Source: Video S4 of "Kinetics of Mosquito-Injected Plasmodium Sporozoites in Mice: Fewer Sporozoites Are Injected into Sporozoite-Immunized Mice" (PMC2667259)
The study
The authors follow malaria sporozoites (Plasmodium berghei) delivered by Anopheles stephensi mosquitoes, in the skin of control mice and of mice immunized against sporozoites. They also film individual infected mosquitoes salivating into drops of medium on a slide.

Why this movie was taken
It is the negative control of the slide experiment. An infected mosquito is immobilized on a slide with its feeding stylets under a coverslip, in 5 µl of RPMI medium containing BSA conjugated with FITC. Companion movies use a FITC-conjugated antibody against the P. berghei CS protein (3D11) instead. Red: sporozoites, which constitutively express the fluorescent protein RedStar. Green: the FITC-BSA in the medium. The long, dim structure is the proboscis, which the paper describes as orange by autofluorescence in its other movies. Single panel, fluorescence stereomicroscope. Each frame was captured for 1 s; 73 frames cover 5 min 32 s of real time (about 4.6 s apart if evenly spaced). No clock or scale bar is seen in the two frames checked; the paper gives a 100 µm bar for its videos, so scale here is unsure.

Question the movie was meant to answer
How do the sporozoites, the saliva and the labelled medium behave in and around the proboscis over time in this control medium?

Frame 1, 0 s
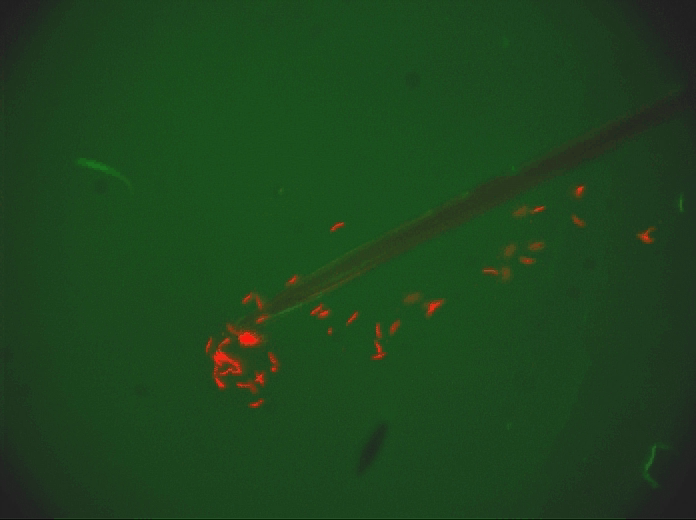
An infected mosquito is acting as a living syringe. *Plasmodium berghei* sporozoites stored in its salivary glands leave with the saliva through the salivary duct and the fine canal of the hypopharynx. The separate food canal, formed largely by the labrum, carries fluid the other way when the mosquito sucks, so the stylets can both release parasites and draw in medium. CS protein coats each sporozoite and is shed as the parasite glides, which makes it the target of the 3D11 antibody in the companion movies. Here BSA carries the FITC instead. The control therefore asks whether labelled protein collects on parasites or in saliva, or alters sporozoite release, without CS-specific binding.

Salivation has already begun: RedStar-positive sporozoites lie outside the mouthparts, most densely just beyond the tip, with others scattered mainly along one flank. The intense spot beside the tip is probably several sporozoites bunched together, perhaps just expelled. Many parasites are separate, short, slightly curved rods, and none has an evident FITC coat. FITC-BSA fills the medium almost evenly, and the proboscis shaft appears darker than the medium, so there is no obvious labelled column inside it. One frame cannot show whether the parasites are gliding, drifting or still emerging.

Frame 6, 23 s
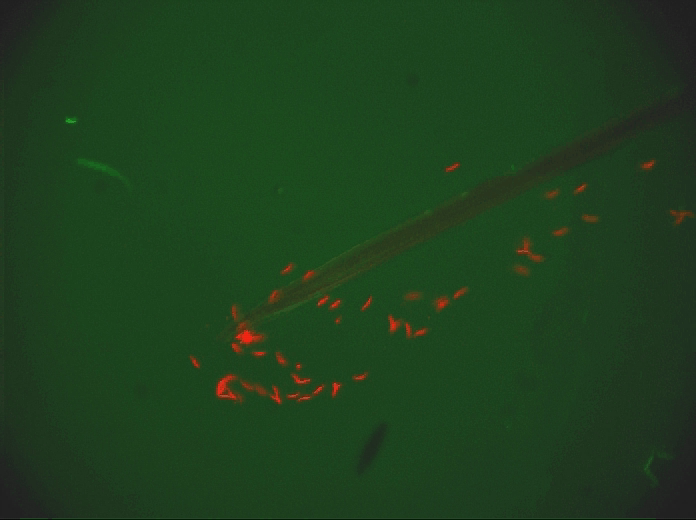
The ejected sporozoites are spreading out mainly because fluid is carrying them. The loose ring beyond the tip opens into an arc whose far end sweeps back alongside the proboscis, and parasites farther along both flanks shift toward the head. Neighbours keep roughly their order, and a FITC-bright, non-parasite particle drifts the same general way, so passive transport explains this better than gliding, which on a flat surface typically traces circles. Saliva outflow could drive it, though drift of the thin film under the coverslip could too. Several parasites near the shaft lag, probably in slower fluid or lightly attached.

The bunch at the tip persists but loosens, with individual rods now just outside it. That could be clump dispersal, fresh release or both. A distinct FITC-poor patch appears beside the stylet tip at 14 s, as rods separate from the edge of the bunch, and has gone by 18 s. It might be one short puff of unlabelled saliva displacing FITC-BSA. The sporozoites still gain no visible FITC coat, as expected without CS-specific binding.

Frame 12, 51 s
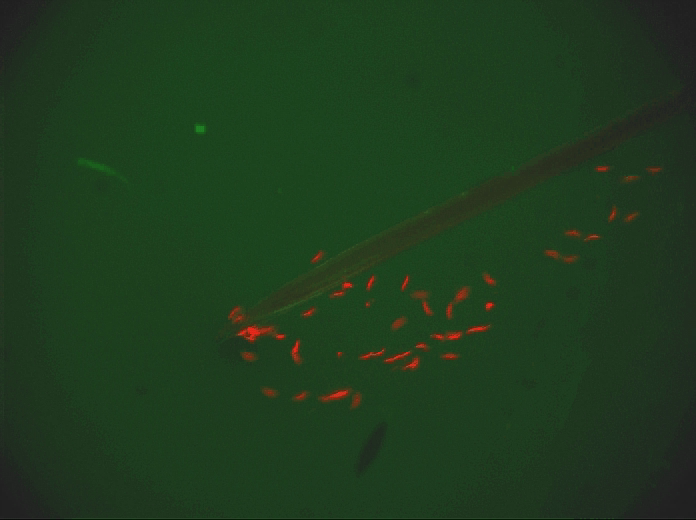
Flow around the mouthparts goes from slow drift to a surge, with sporozoites carried mainly as passengers. Until about 46 s they creep headward and the tight curl beyond the tip unwinds into separate rods. Then most lurch together within one frame interval, by roughly a body length or more: the outer row sweeps headward, while a parasite on the opposite flank and the FITC-bright particle shift back toward the shaft. Motion this coordinated points to fluid, not gliding. The shaft itself stays still, so a proboscis swing did not cause it. A stronger salivary pulse may contribute, but outflow alone would not be expected to draw the opposite flank inward, so a wider drift or circulation of the film is at least as likely.

The bunch at the tip stretches into a loose strand, so it is shedding parasites; fresh release remains possible but is not resolved. The FITC-poor patch beside the tip returns at about 32 s and this time lasts, more than 10% dimmer than medium farther away and spreading by 51 s. That strengthens the earlier suggestion of unlabelled saliva displacing FITC-BSA, though thinner fluid beside the stylets could also dim it. Neither parasites nor this putative saliva visibly concentrate FITC-BSA.

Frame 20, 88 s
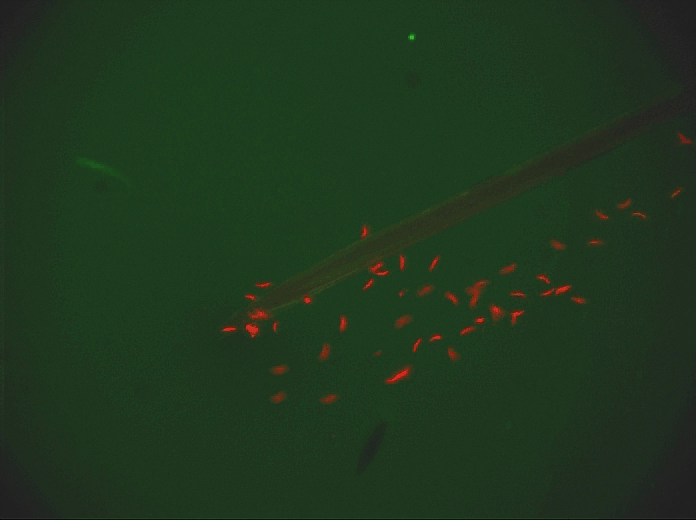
Fluid leaving the tip, probably saliva, is now pushing the nearest sporozoites apart rather than simply carrying the whole field headward. The surge is not a single step: parasites on the near flank keep streaming headward until about 60 s, slow to their earlier pace by 65 s and almost stall between 78 and 88 s. Near the tip, however, a pair on the opposite flank separates and moves headward, out-of-focus parasites on the near flank move away, and by 83 s a rod lies beyond the bunch. Film drift alone would not spread them this way. That rod could be newly expelled or shed from the bunch, which has split into smaller groups.

The darker patch grows into a broad, soft-edged zone while the shaft stays still, as expected if unlabelled saliva dilutes the FITC-BSA. The whole medium also dims somewhat, perhaps from bleaching, so only the local contrast counts. From 69 s the FITC-bright particle and a parasite on that flank move headward faster, suggesting that flow has shifted there. The sporozoites still show no FITC coat.

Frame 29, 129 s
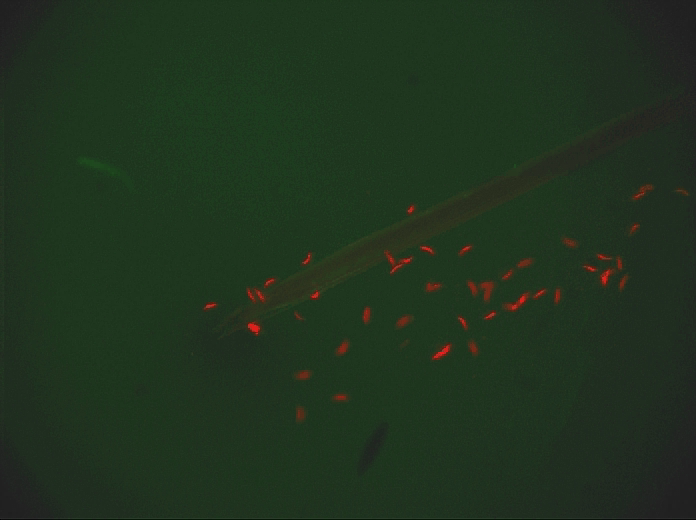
Saliva, if that is what dilutes the FITC-BSA, keeps flowing while the supply of parasites pauses. At about 92-97 s a fresh, compact FITC-poor focus forms beside the tip inside the older diffuse zone, just as the stalled parasites start drifting headward again, which fits a renewed outflow. The zone then stays well defined, about 15% dimmer than medium farther away. Yet the sporozoites there at 129 s can be accounted for by those present at 88 s, so no new release is resolved. The upper group in the bunch separates into two rods on the opposite flank, the earlier pair moves headward along the shaft, and the rod ahead of the tip swings outward toward that side. One compact clump stays put, probably stuck together or sheltered from the flow.

Farther away, most sporozoites drift slowly headward, unevenly from frame to frame. Neighbours turn as they go, which fits tumbling in sheared fluid, although active flexing could contribute. A few out-of-focus parasites hardly move, suggesting slower fluid at other depths or attachment to a surface. The FITC-bright particle quickly leaves the field, so flow remains stronger on its side. Still no sporozoite gains a FITC coat.

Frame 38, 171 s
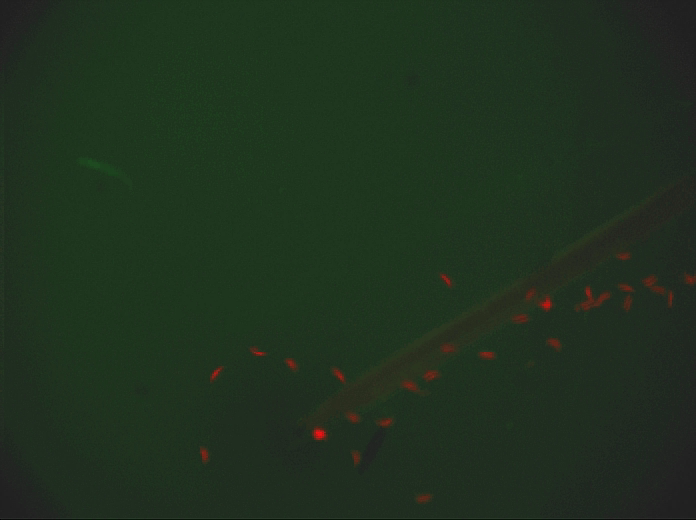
The mosquito itself becomes the main force here: it swings its proboscis sideways and back slightly, dragging fluid and parasites along. The shaft starts to creep after about 138 s, and most of the swing, some six parasite lengths at the tip, falls within one frame interval at 148-152 s. Smaller settling movements follow until about 166 s. Fixed debris stays in place, so this is true movement rather than a slide shift.

Beforehand, the pause in parasite supply probably ends. An extra, out-of-focus rod appears at the stylet tip at 138 s and is clear of it by 148 s, while the rod ahead of the tip is pushed farther out. Arrival from another depth is possible, but the outward path suits release in saliva.

The compact clump travels with the tip, so it is more likely attached to the mouthparts than merely sheltered from flow. Rods on the opposite flank follow only partway and end up in a loose arc. A FITC-poor zone lies just inside that arc and deepens around the relocated tip by 171 s, consistent with saliva outflow, although displacement by the stylets remains possible.

As the proboscis settles, most parasites slow and nearly stop, which supports passive transport over gliding. They blur as focus changes, still without a visible FITC coat.

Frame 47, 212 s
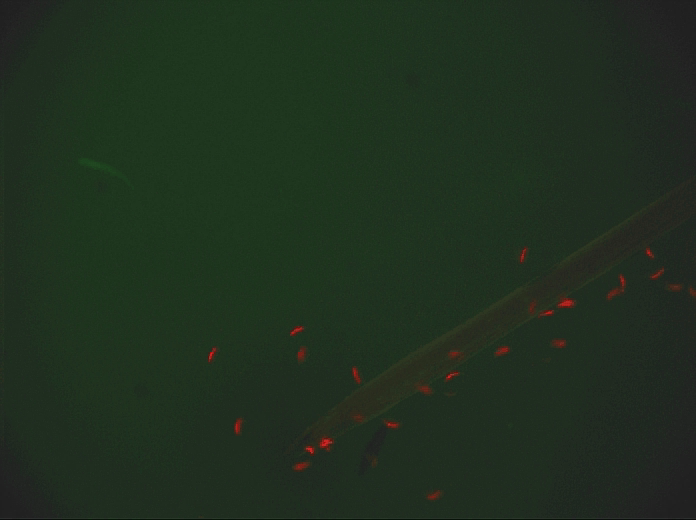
The mosquito releases sporozoites a few at a time, and this is the clearest ejection so far. Around 175 s, two out-of-focus parasites appear at the stylet tip, where only the clump had been seen. One is clear of the mouthparts by 180 s and soon slows in the surrounding medium, while the other stays at the opening. At 194 s another rod is faintly visible within the mouthparts, beside the clump. By 198 s that place is empty and two parasites crowd the opening, and by 207 s one of them lies just outside. This sequence suggests a parasite arriving through the mouthparts and one leaving, although which of the two leaves is unclear and changes in depth could contribute. Outward movement on this scale is hard to explain by refocusing alone, and the FITC-poor zone persists around them, strengthening the case for saliva outflow.

Farther out, an older sporozoite leaves the field in the opposite direction from those drifting headward along both flanks. One in the arc turns through more than a right angle but hardly advances, fitting tumbling, with flexing possible. The clump stays at the tip, probably adherent. No sporozoite gains a visible FITC coat, including those just released.

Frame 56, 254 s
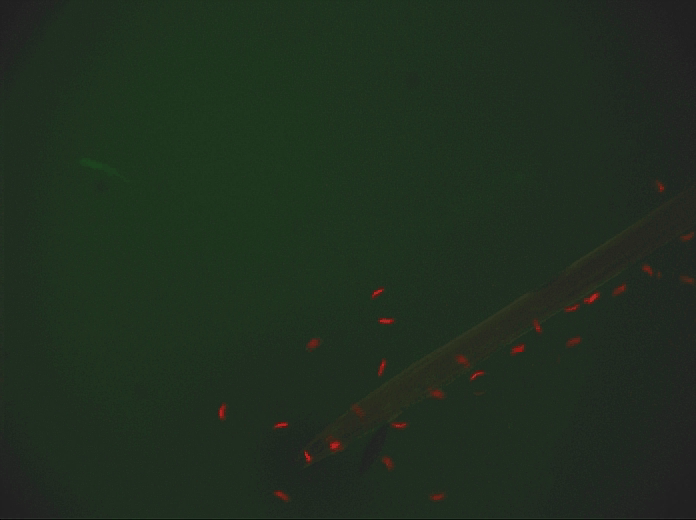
The mosquito keeps releasing sporozoites in small numbers while the fluid carries earlier ones away. At 244 s a parasite shows faintly within the mouthparts beside the clump; at 249 s that spot has faded and a sharp rod lies just outside the tip, while another parasite still waits at the opening. The new rod is therefore probably fresh from the canal, or the waiting parasite left and was replaced, and the last stretch takes no more than a few seconds. The rod expelled earlier drifts farther out, and the clump again stays with the mouthparts.

On the opposite flank, flow comes in steps and varies across the film: the outermost sporozoite moves headward three to four body lengths at a time, at 217-221 s and 235-240 s, overtaking its neighbour. The proboscis twitches slightly sideways and back between 226 and 240 s, so the second step may have been stirred by the mosquito's movement; the first came with the shaft almost still and could be a salivary pulse. A rod beside the shaft lags and an out-of-focus one barely moves. Two rods turn as they go, as in sheared fluid. The FITC-poor zone deepens again at the tip by 254 s and seems to extend headward along this flank, as if diluted medium were carried with the parasites, though overall dimming makes its edge uncertain. Even new arrivals show no FITC coat.

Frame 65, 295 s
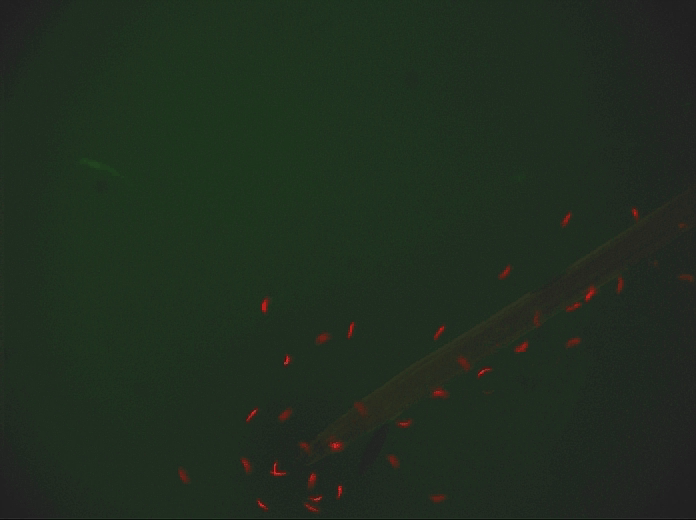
The mosquito now releases sporozoites in bursts, its most productive visible release so far. Between 258 and 267 s about five new parasites appear around the stylet tip, where one had waited at the opening. They spread into separate rods by 281 s, and at least one more joins them at 277 s. Between 286 and 295 s three or four more appear at and beside the tip, one of them still within the end of the mouthparts; one L-shaped signal is either two overlapping rods or one bent parasite.

Between the larger bursts, most sporozoites on the opposite flank jump headward together at 281-286 s, the farthest by about six body lengths, while one or two ahead of the tip move outward. They then almost stop, again fitting passive transport. The proboscis shaft does not measurably move, so a salivary pulse explains this better than a stylet swing, though unseen film flow could contribute. Parasites on the near flank hardly shift, and the adherent clump stays put.

The FITC-poor zone still surrounds the emerging parasites, consistent with unlabelled saliva carrying them out. None gains a distinct FITC coat.

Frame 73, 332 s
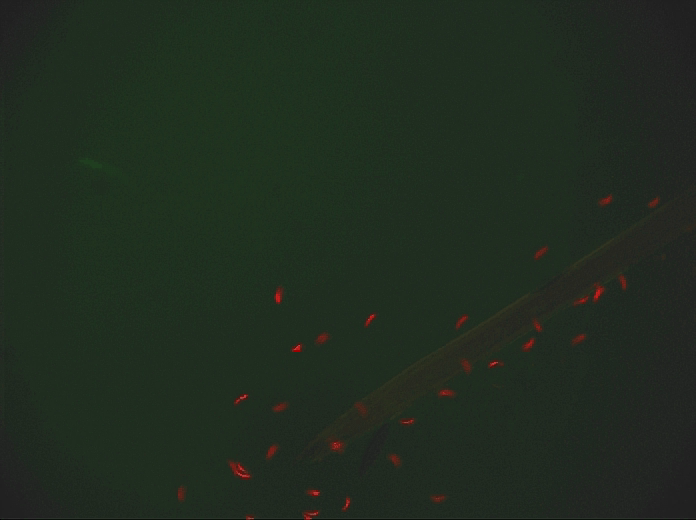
The mosquito's burst of release ends here, and the expelled sporozoites coast to near rest. The last rod at the stylet tip moves clear, mostly by 314 s, and none visibly replaces it; only the adherent clump remains. The latest group spreads outward, and parasites on the opposite flank slide headward, both decelerating as expected when salivary outflow weakens. Parasites ahead of the tip keep creeping outward by small fractions of a body length, the outermost slightly faster after 322 s, perhaps from residual outflow or film drift. Near-flank parasites move little.

The L-shaped signal opens into a smoother curve beside its neighbour, slightly favouring one bent parasite, though overlap remains possible. A hooked sporozoite on the opposite flank changes outline while advancing little; it may be flexing or tilting, but none clearly circles.

The FITC-poor zone loses contrast: the medium at the tip becomes brighter after about 300 s even as the rest of the field goes on dimming. FITC-BSA is therefore probably mixing back in as saliva outflow weakens. To the end, FITC-BSA forms no distinct coat or trail on sporozoites, and their release proceeds in it, as this control required.

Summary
The mosquito salivates through the hypopharynx, delivering *P. berghei* sporozoites into FITC-BSA medium, where fluid carries them off. Many are already outside at 0 s. A coordinated surge moves them at 46-51 s and continues to about 60 s with the proboscis still, and the bunch at the tip loosens. A FITC-poor zone, probably unlabelled saliva, flickers at 14 s, lasts from 32 s, is broad by 88 s and is renewed at 97 s. It persists to 129 s without resolved new release, so saliva and parasites may not leave in fixed proportion. One parasite probably emerges at 138 s. The mosquito then swings its proboscis, mostly within 148-152 s, dragging parasites along, while one clump stays with the mouthparts. Release is clearest afterwards: two parasites appear at the tip around 175 s, others lie outside by 207 s and 249 s after one was glimpsed within the mouthparts, about five come at 258-267 s, at least one at 277 s, and three or four at 286-295 s. By 332 s the last has cleared the tip, the parasites have slowed and the FITC-poor zone is filling in. Passive transport explains most movement; individual flexing remains possible, but no sporozoite clearly glides in circles.

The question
The movie answers most of it. For labelling, the answer is clear: sporozoites leave intermittently and drift away without a FITC coat, trail or aggregate, including those just released (175-212 s, 258-295 s). Their FITC signal never clearly exceeds the surrounding medium and is mostly slightly lower, whereas in the companion 3D11 movies some parasites and material on the mouthparts become strongly FITC-bright. A very weak coat could still be hidden by the medium. No labelled column is evident inside the proboscis. For saliva, the evidence is indirect: the FITC-poor zone fits unlabelled saliva diluting the medium. It grows while the shaft is still, and a similar zone expands around an almost still proboscis in one 3D11 movie (Video S5), so displacement by moving stylets is not the main explanation. The medium dims throughout, probably partly from bleaching, so only local contrast counts. CS-specific labelling rests on the comparison with those companion movies, not on this one alone.

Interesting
1. Parasite output varies while the FITC-poor zone persists (none resolved at 88-133 s, then bursts at 258-295 s). Sporozoites may enter the duct in batches, or clog and clear the canal; in dissected glands they accumulate at barriers such as fused ducts and are rarely seen inside ducts (PMC6686039). Moderate confidence in the bursts, low in the cause. Faster imaging of the duct and proboscis, with a dye marking saliva, would test this.

2. One clump stays with the mouthparts through the swing at 148-152 s and to 332 s, while other parasites pass it on their way out. Retained sporozoites could reach a later bite site or never be delivered. High confidence that it travels with the tip, moderate that it adheres. Wash the stylets, image them at high magnification, and count parasites delivered by successive probes.

3. No clear gliding appears, although albumin-containing RPMI is used to activate sporozoite gliding in other work (PMC8557484, PMC6119338). In one of those assays the parasites were first spun down in a glass-bottomed plate (PMC8557484), so lack of firm attachment here, as well as flow or temperature, could explain the difference. Low to moderate confidence, because frames are about 4.6 s apart and drift masks slow movement. Film ejected sporozoites after flow stops, at controlled temperatures, with and without cytochalasin D.

